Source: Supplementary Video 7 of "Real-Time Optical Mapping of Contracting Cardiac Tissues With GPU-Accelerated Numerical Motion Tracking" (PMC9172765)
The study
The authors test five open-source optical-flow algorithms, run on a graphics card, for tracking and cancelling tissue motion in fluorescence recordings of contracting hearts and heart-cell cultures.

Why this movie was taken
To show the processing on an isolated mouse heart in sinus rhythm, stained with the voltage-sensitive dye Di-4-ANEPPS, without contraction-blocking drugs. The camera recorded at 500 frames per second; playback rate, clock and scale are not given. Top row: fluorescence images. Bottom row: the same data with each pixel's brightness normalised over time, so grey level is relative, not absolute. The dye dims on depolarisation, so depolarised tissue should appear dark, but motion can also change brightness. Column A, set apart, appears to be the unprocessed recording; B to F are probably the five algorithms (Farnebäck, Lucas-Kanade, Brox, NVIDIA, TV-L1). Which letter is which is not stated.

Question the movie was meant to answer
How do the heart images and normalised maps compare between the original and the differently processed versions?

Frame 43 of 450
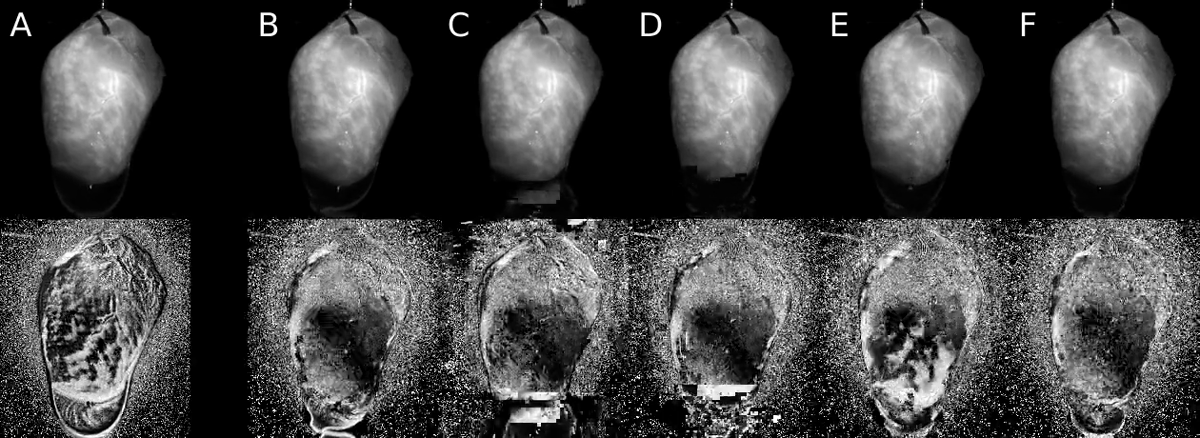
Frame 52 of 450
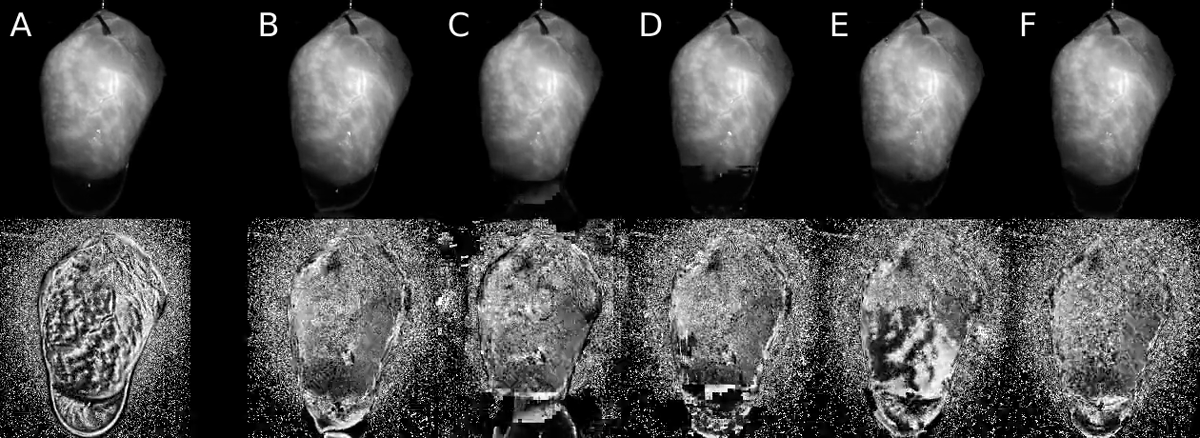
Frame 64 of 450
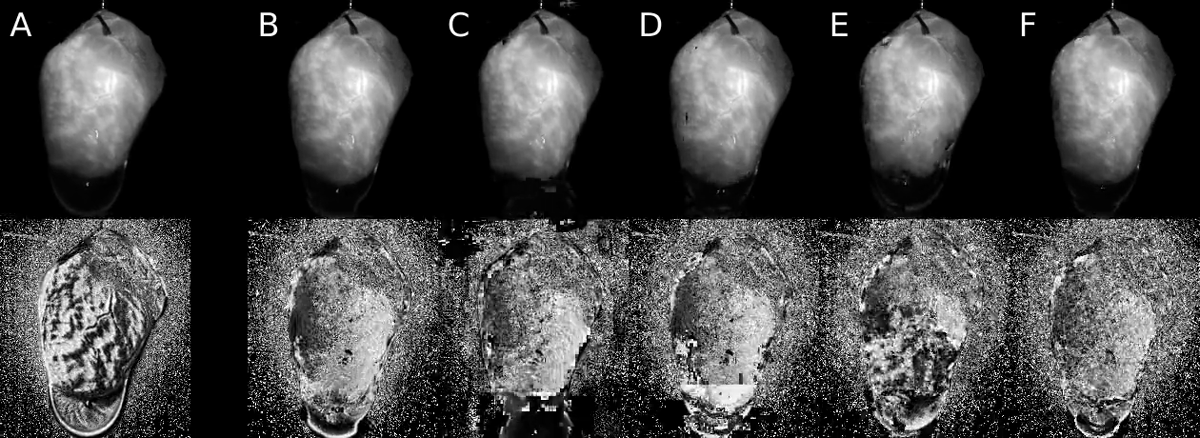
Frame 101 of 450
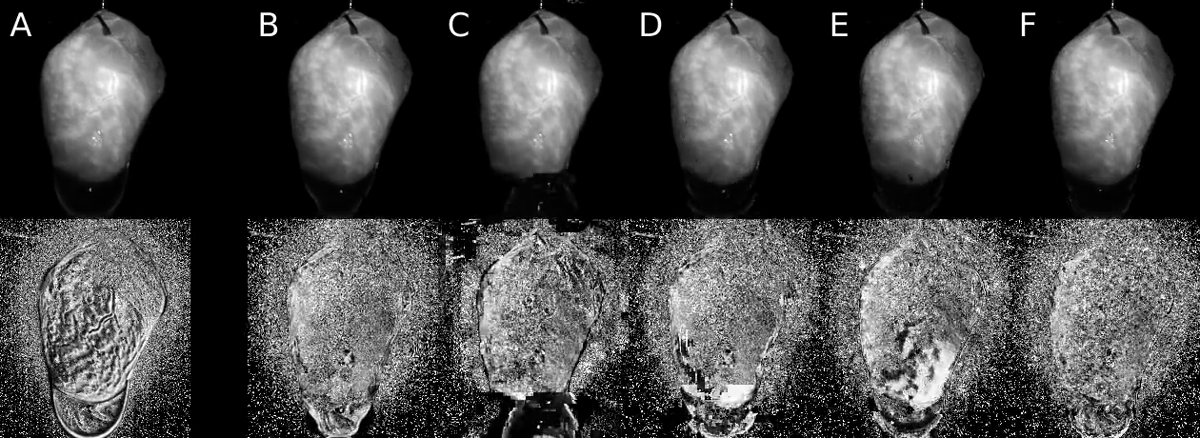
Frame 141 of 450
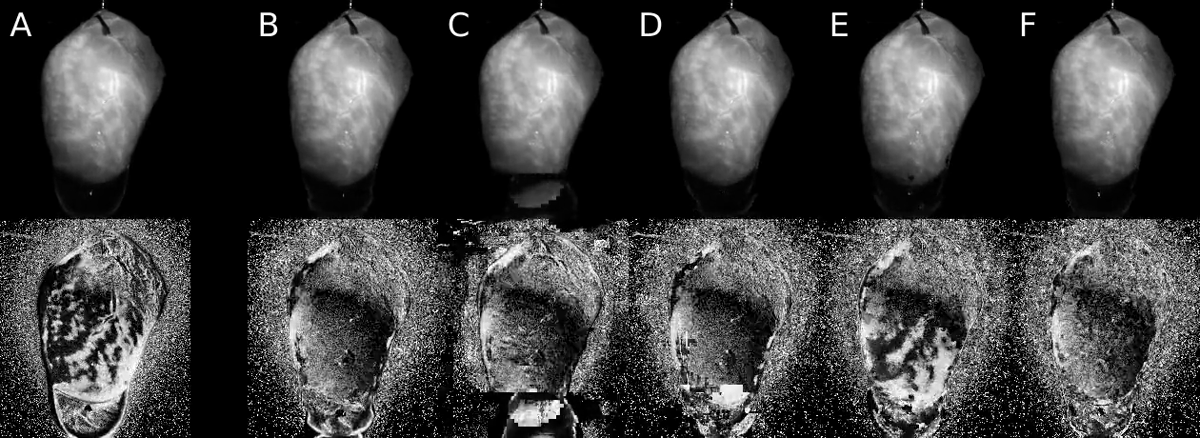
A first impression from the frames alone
A similar sharp border appears in diastole, early repolarisation and contraction, with its contrast reversing. C shows a dark right-flank wedge before the upstroke (frames 26, 39, 129). C and D show a darker flank behind a sharp edge after the sweep (frames 52, 147, 244, 341, 437). The flank is bright behind a similarly placed edge during contraction (frames 64, 159, 256, 360). A purely electrical border should appear only in repolarisation, and a purely mechanical one should be weak in diastole. A fixed structure would explain all three: the groove between the ventricles, a coronary vessel, a bend in the wall, or a lamp edge. If it is the groove, different potassium currents and different shortening on its two sides could both contribute. The exact overlap of the borders has not been measured.

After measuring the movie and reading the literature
Moving heart's brightness makes a false electrical border
In a film of one beating mouse heart, one side looks dark just before and just after each electrical wave and bright during contraction; most of this flip can be reproduced by a slow brightness change leaking through the rolling window used to rescale each pixel, without that side recovering later electrically.

Two limits first. This is one heart and five beats, and what causes the slow brightness change cannot be tested here: that needs ratiometry or a contraction blocker.

The first reader saw the right flank dark before the electrical wave, dark just behind it and bright in contraction, and proposed one fixed structure. The sequence is real: dark, dark, bright in 5/5, 5/5 and 4/4 beats in columns B, C, D and F. Column E loses the middle sign in 3 of 5 beats, and the untracked column A shows the opposite sign throughout. "Same border" is only partly right. The edges share an upper corner, but at row 100 the pre-wave edge lies at column 115 and the post-wave edge at 101, beside a vessel-like streak. Most gradient comparisons barely exceed chance shifts.

A simpler source is available. After tracking, flank fluorescence swells by 2.5-4% with contraction and drains through diastole; the action potential is about 2%. Each pixel is rescaled in a sliding window reaching, by my fit, about 20 frames both ways. Just after the upstroke that window already holds the coming contraction brightening, so a recovered flank is drawn dark. Before the upstroke the diastolic decline is enough: a backward-only window also leaves the flank dark.

In unnormalised fluorescence the flank is not behind mid-wall in 16 of 20 beat-columns four frames after the action potential, and in 20 of 20 at six and eight, though the later values include the contraction rise. Giving every pixel one action potential on its own slow baseline recreates the dark post-wave flank in 16 of 16 beat-columns; a backward-only window brightens it in 15 of 16.

Against this: simulated contrast varies between beats more than the observed contrast, falls short after the upstroke, overshoots before it, and lacks the crisp vessel-side line. The source is compressed 8-bit video. A small repolarisation difference is therefore not excluded.

It has not been repeated independently. Video 4 appears to be the same recording, and the rabbit in Video 9 shows patches with a different sequence.

The paper plots the slow baseline for this heart (Figure 7E), attributes it to motion relative to the lamps, and notes that a short window suppresses it. Related papers describe the same artefact class. The border and the window's forward reach are not mentioned in passages read. This is a caution about reading such maps after the upstroke, not a biological finding.

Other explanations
1. One fixed groove, vessel or bend behind all three borders (first reader). For: shared upper corner near column 110, rows 70-90; post-upstroke edge follows a vessel-like streak. Against: 14-pixel divergence of pre and post-upstroke edges at row 100; 5 of 6 gradient comparisons in B and F not clearly above chance shifts. Anatomy may shape parts of the edges. About 15% as main cause.
2. Regional repolarisation difference. For: dark flank after the wave, 5/5 beats in four columns; crisp line unexplained. Against: no lag in 16/20 beat-columns at +4 and 20/20 at +6, with the contraction-rise caveat; sign flips in 15/16 with a backward-only window; flank already dark before depolarisation. About 7% for the main contrast; a small difference is not excluded.
3. Sharp lamp edge fixed to the camera. Tissue moves 4-9 pixels, but the contraction edge is too broad to decide; under 10%. A smooth light gradient belongs to the preferred explanation.
4. Tracking failure. Against: B tracks vessel and flank below 1 pixel; B, C, D, F agree. For: sign is opposite in untracked A, and E loses the post-upstroke sign in 3/5 beats. Under 5% for B, C, D and F; a correctly tracked moving tissue in uneven light also gives a different sign from A.
5. Noise or compression. Against: 5/5 beats; odd/even 0.86-0.94. Under 2%.
These overlap, so they need not sum to one.

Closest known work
Nearest: PMC9172765 (source, opened): same heart, same residual baseline (Figure 7E), same cause offered, effect of window length noted. Left as new: only the check that a two-sided window can carry contraction brightness into the post-upstroke map of this recording.
PMC7264405 (passages opened): rabbit; tracked blue-channel maps without voltage signal still show residual intensity patches, compensated by ratiometry. Same artefact class; no phase-reversing mouse border in passages read.
PMC10952556 (review, passages opened): tracking alone does not address uneven light and dye loading.
PMC6224482 (passages opened): illumination artefacts cannot be overcome by tracking.
PMC13370694 (abstract only): emission ratiometry plus tracking with monophasic action potentials; the remedy.
PMC7953022 (abstract only): mouse early repolarisation; no regional border in the abstract.
One search for sliding-window normalisation artefacts returned only the source as relevant.

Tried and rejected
Edge tracing below row 120: positions jump by more than 10 pixels, with glare near (100,140). Phase-correlation displacement locked onto zero in several patches; replaced by contrast-enhanced template matching. A check failed on a library argument. Single-frame timing from Video 4: compression steps, so the main movie was used. Pixel-level raw maps before the upstroke are too coarse in 8 bits to trace an edge. Rabbit onsets in a check miss beats; weak evidence. Not established: which ventricle the flank is, what the streak is, which algorithm each letter stands for.

